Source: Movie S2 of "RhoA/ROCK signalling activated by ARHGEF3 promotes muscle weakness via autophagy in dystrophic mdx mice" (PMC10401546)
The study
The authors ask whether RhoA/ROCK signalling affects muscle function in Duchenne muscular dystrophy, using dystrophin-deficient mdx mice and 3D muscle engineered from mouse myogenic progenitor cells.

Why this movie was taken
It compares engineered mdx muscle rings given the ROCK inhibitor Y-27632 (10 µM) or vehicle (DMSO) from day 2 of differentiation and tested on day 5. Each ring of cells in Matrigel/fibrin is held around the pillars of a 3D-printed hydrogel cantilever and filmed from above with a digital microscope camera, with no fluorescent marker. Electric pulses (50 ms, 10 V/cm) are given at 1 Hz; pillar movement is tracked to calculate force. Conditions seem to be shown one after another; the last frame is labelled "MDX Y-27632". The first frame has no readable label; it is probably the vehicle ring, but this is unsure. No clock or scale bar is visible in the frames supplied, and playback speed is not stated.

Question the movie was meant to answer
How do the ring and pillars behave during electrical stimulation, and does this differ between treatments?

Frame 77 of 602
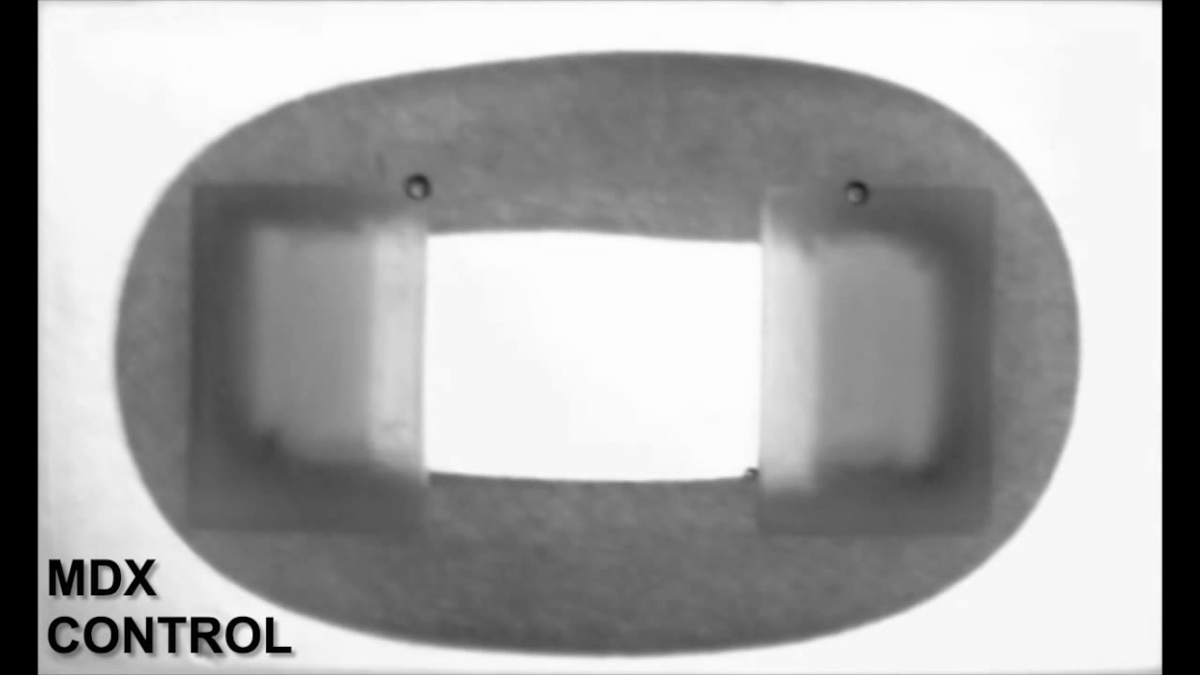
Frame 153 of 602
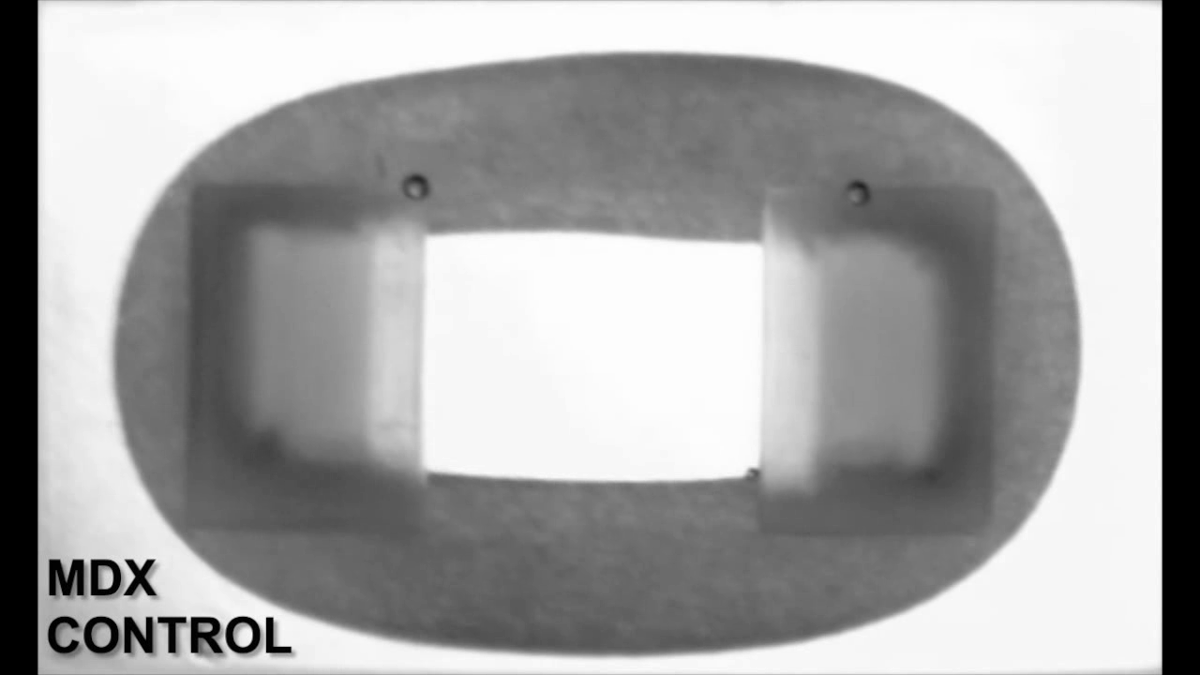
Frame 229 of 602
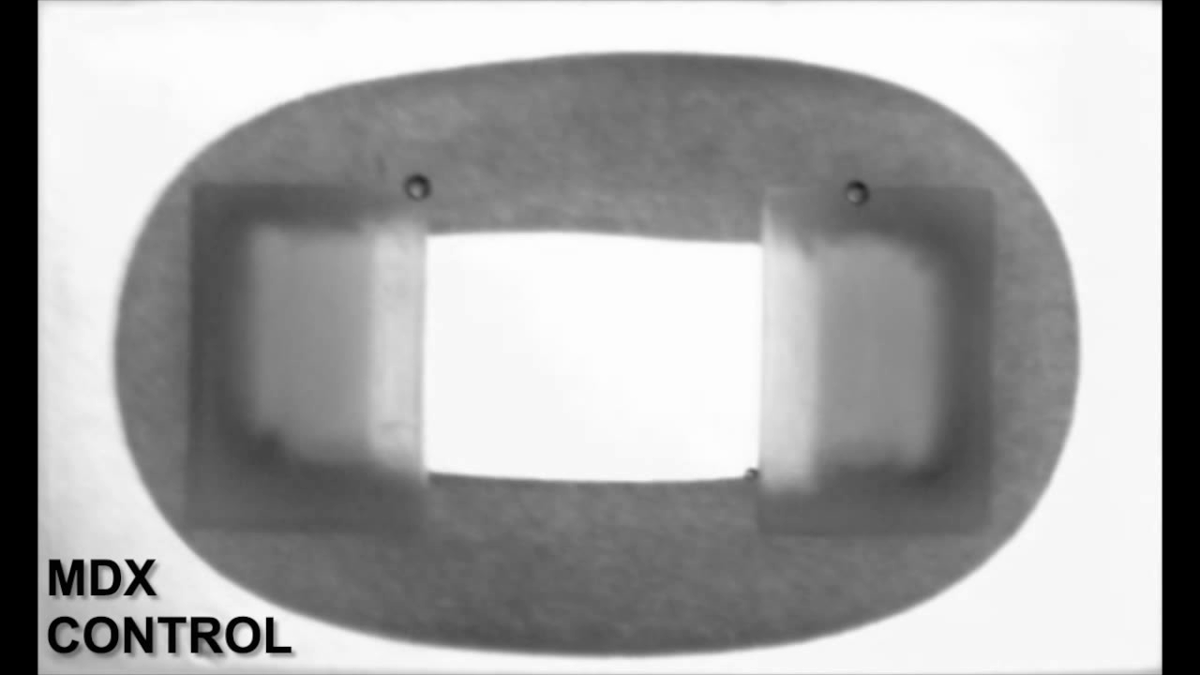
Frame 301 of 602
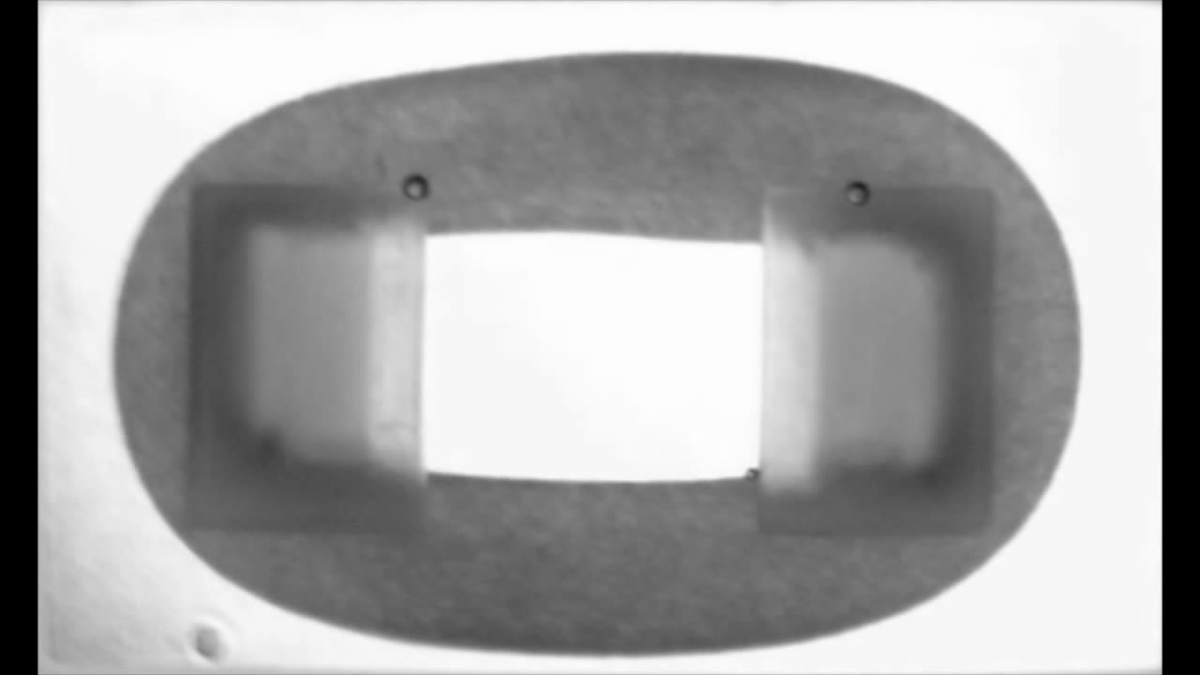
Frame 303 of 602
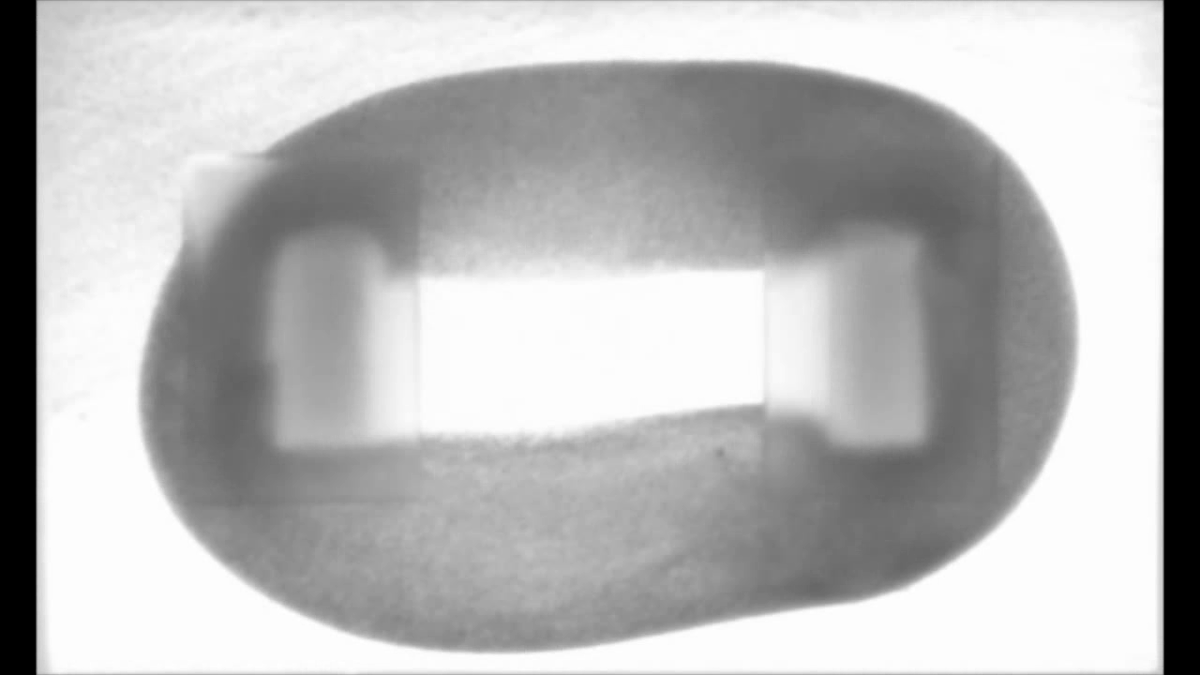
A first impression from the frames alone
The Y-27632 mdx ring moves its pillars over twice as far on every paced beat. Seen: both rings twitch eight times at about 30-frame spacing. The treated ring narrows its pillar gap by about 1.3-1.5% per beat, the control by about 0.5-0.9%, and the ranges do not overlap. Established: sarcomeric contraction is switched on through troponin and does not need ROCK, while ROCK can influence myoblast differentiation. Inference: inhibition from day 2 may have let dystrophin-deficient progenitors form more, or more mature, contractile myotubes, a chronic effect on muscle formation. With one ring per condition, the drug cannot be named as the cause.

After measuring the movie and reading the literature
ROCK-inhibited dystrophic muscle ring twitches about twice as far
In this movie the one lab-grown dystrophic muscle ring given a ROCK-blocking drug pulls its posts about 2.2 times as far on each of eight beats as the one untreated ring; the paper reports the same direction with a smaller average gain (25-30%) and finds no sign of extra muscle formation.

What cannot be tested comes first. There is one treated ring and one vehicle ring, and no movie of acute drug, washout or replicates. These pixels therefore show a difference between two rings, not its cause.

The difference is real. Under 1 Hz pacing both rings twitch eight times, drawing the pillars together. All eight treated beats (4.6-5.2 px of gap closure) exceed all eight vehicle beats (1.7-2.8 px), a ratio of 2.2. Narrow tracking boxes and a second edge method give about 2.1 to 2.4. Jitter in still frames is below 0.02 px and a known shift is recovered. The size varies with the feature followed, from 1.8-fold to 2.8-fold. One crude edge method gave only 1.5-fold, but it had locked onto a shadow in the treated ring.

How far does it extend? Movie S1 has no treated ring, but it has one untreated mdx ring on the same day 5. It closes its gap by 3.2 px (3.2-3.8 by narrower boxes), between the two S2 rings. Two untreated rings thus differ by about half, as much as or more than the treated ring exceeds the better of them. The direction holds in these three rings, but the 2.2-fold size is partly a weak vehicle example.

The paper reports this. It cites the movie with Fig 1C and gives a 25-30% force gain over three paired experiments. Its example traces differ about 1.5-fold by my reading. In treated mdx mice, muscle force per area also rises, without a gain in muscle weight, and blocking autophagy removes the tetanic gain.

The first reader's idea that more or more mature myotubes formed is only partly supported. A chronic gain in contraction fits. Extra differentiation was looked for and not found: myosin heavy chain was unchanged in the 3D rings, and heavy chain, stained area and fusion index were unchanged in 2D. Finer maturation was not measured. Autophagy was tested in mice, not in these rings, so the mechanism here is open. Geometry is open too: the treated arms look wider from above, and force depends on tissue height along the pillar.

The nearest paper I opened is the source itself; PMC7803538 treats the same drug in dystrophic mice but not twitch force in the passages I read. Nothing biological is left as new. What remains is a caution that this pair of rings overstates the average effect.

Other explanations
1. More, or more mature, myotubes (first reader's mechanism). Against: 3D MHC/GAPDH about 1.1 (ns), 2D MHC+ area and fusion index unchanged. Not closed: sarcomere order, calcium handling and 3D fusion were not measured. About 15%.
2. Ordinary ring-to-ring variation makes most of the contrast in this pair. For: two untreated mdx day-5 rings differ 1.5-fold or more, about as much as the treated ring exceeds the better one (1.2-1.5-fold). Against: the treated ring is the largest of the three, and 3 of 3 paired experiments in the paper go the same way. About 20%.
3. Geometry as the main cause, about 5%; as a contributor, plausible. The treated ring's arms look wider from above (186 and about 210-240 px vs 178 and 175 px vehicle) and focus differs, so tissue height on the pillar may differ. The paper's force formula depends on that height. A top view cannot settle it.
4. Tracking, drift or display artefact, below 3%: opposed pillar motion, agreement of two edge methods, similar magnification by cap gap (339 vs 345 px).
5. Lower passive tone: resting gaps are nearly equal, one ring each and no unloaded reference, so not testable.

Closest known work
PMC10401546 (source, opened): same experiment, movie and direction. It differs in giving a 25-30% mean gain and in finding no MHC-measured differentiation effect. Nothing biological is left as new; only the note that this pair exceeds the reported average.
PMC7803538 (opened by keyword): Y-27632 in dystrophin/utrophin double-knockout mice reduces RhoA+ macrophages, fibrosis and calcification; no twitch force in the passages returned.
PMC4187656 (search listing only, not opened): Y-27632 and motor performance in SOD1 mice; other disease and readout.
Source refs 9 and 10 (not opened): as described by the source, RhoA/ROCK inhibition promoted differentiation in mdx/UKO cells, close to the first reader's mechanism.

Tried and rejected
- Half-level inner edges (1.47-fold): rejected because they locked onto a shadow; a gradient-based edge at the cap restored about 2.1-2.4-fold.
- S1 mdx day 5, upper narrow band: unstable (registration 1.6-6.5 px, gradient up to 25 px), not used. Its lower band gave 3.77 px by registration and 3.19 px by gradient.
- Slow vertical drift and label fades: not opposed horizontal motion.
- Beat evenness as a drug effect: not supported.
- Tracker check on S1: WT day 5 9.9, WT day 7 12.8, mdx day 7 1.0 px, the ordering in Fig 1B.
- Scale from the Fig 1A bar (about 8.8 um/px if that picture is the WT day-7 ring, inference): about 10 um vehicle, 21 um treated. Vehicle falls below the plotted mean of 13.3 um, treated is close to 19.5, so I cannot say the plotted traces come from these rings.

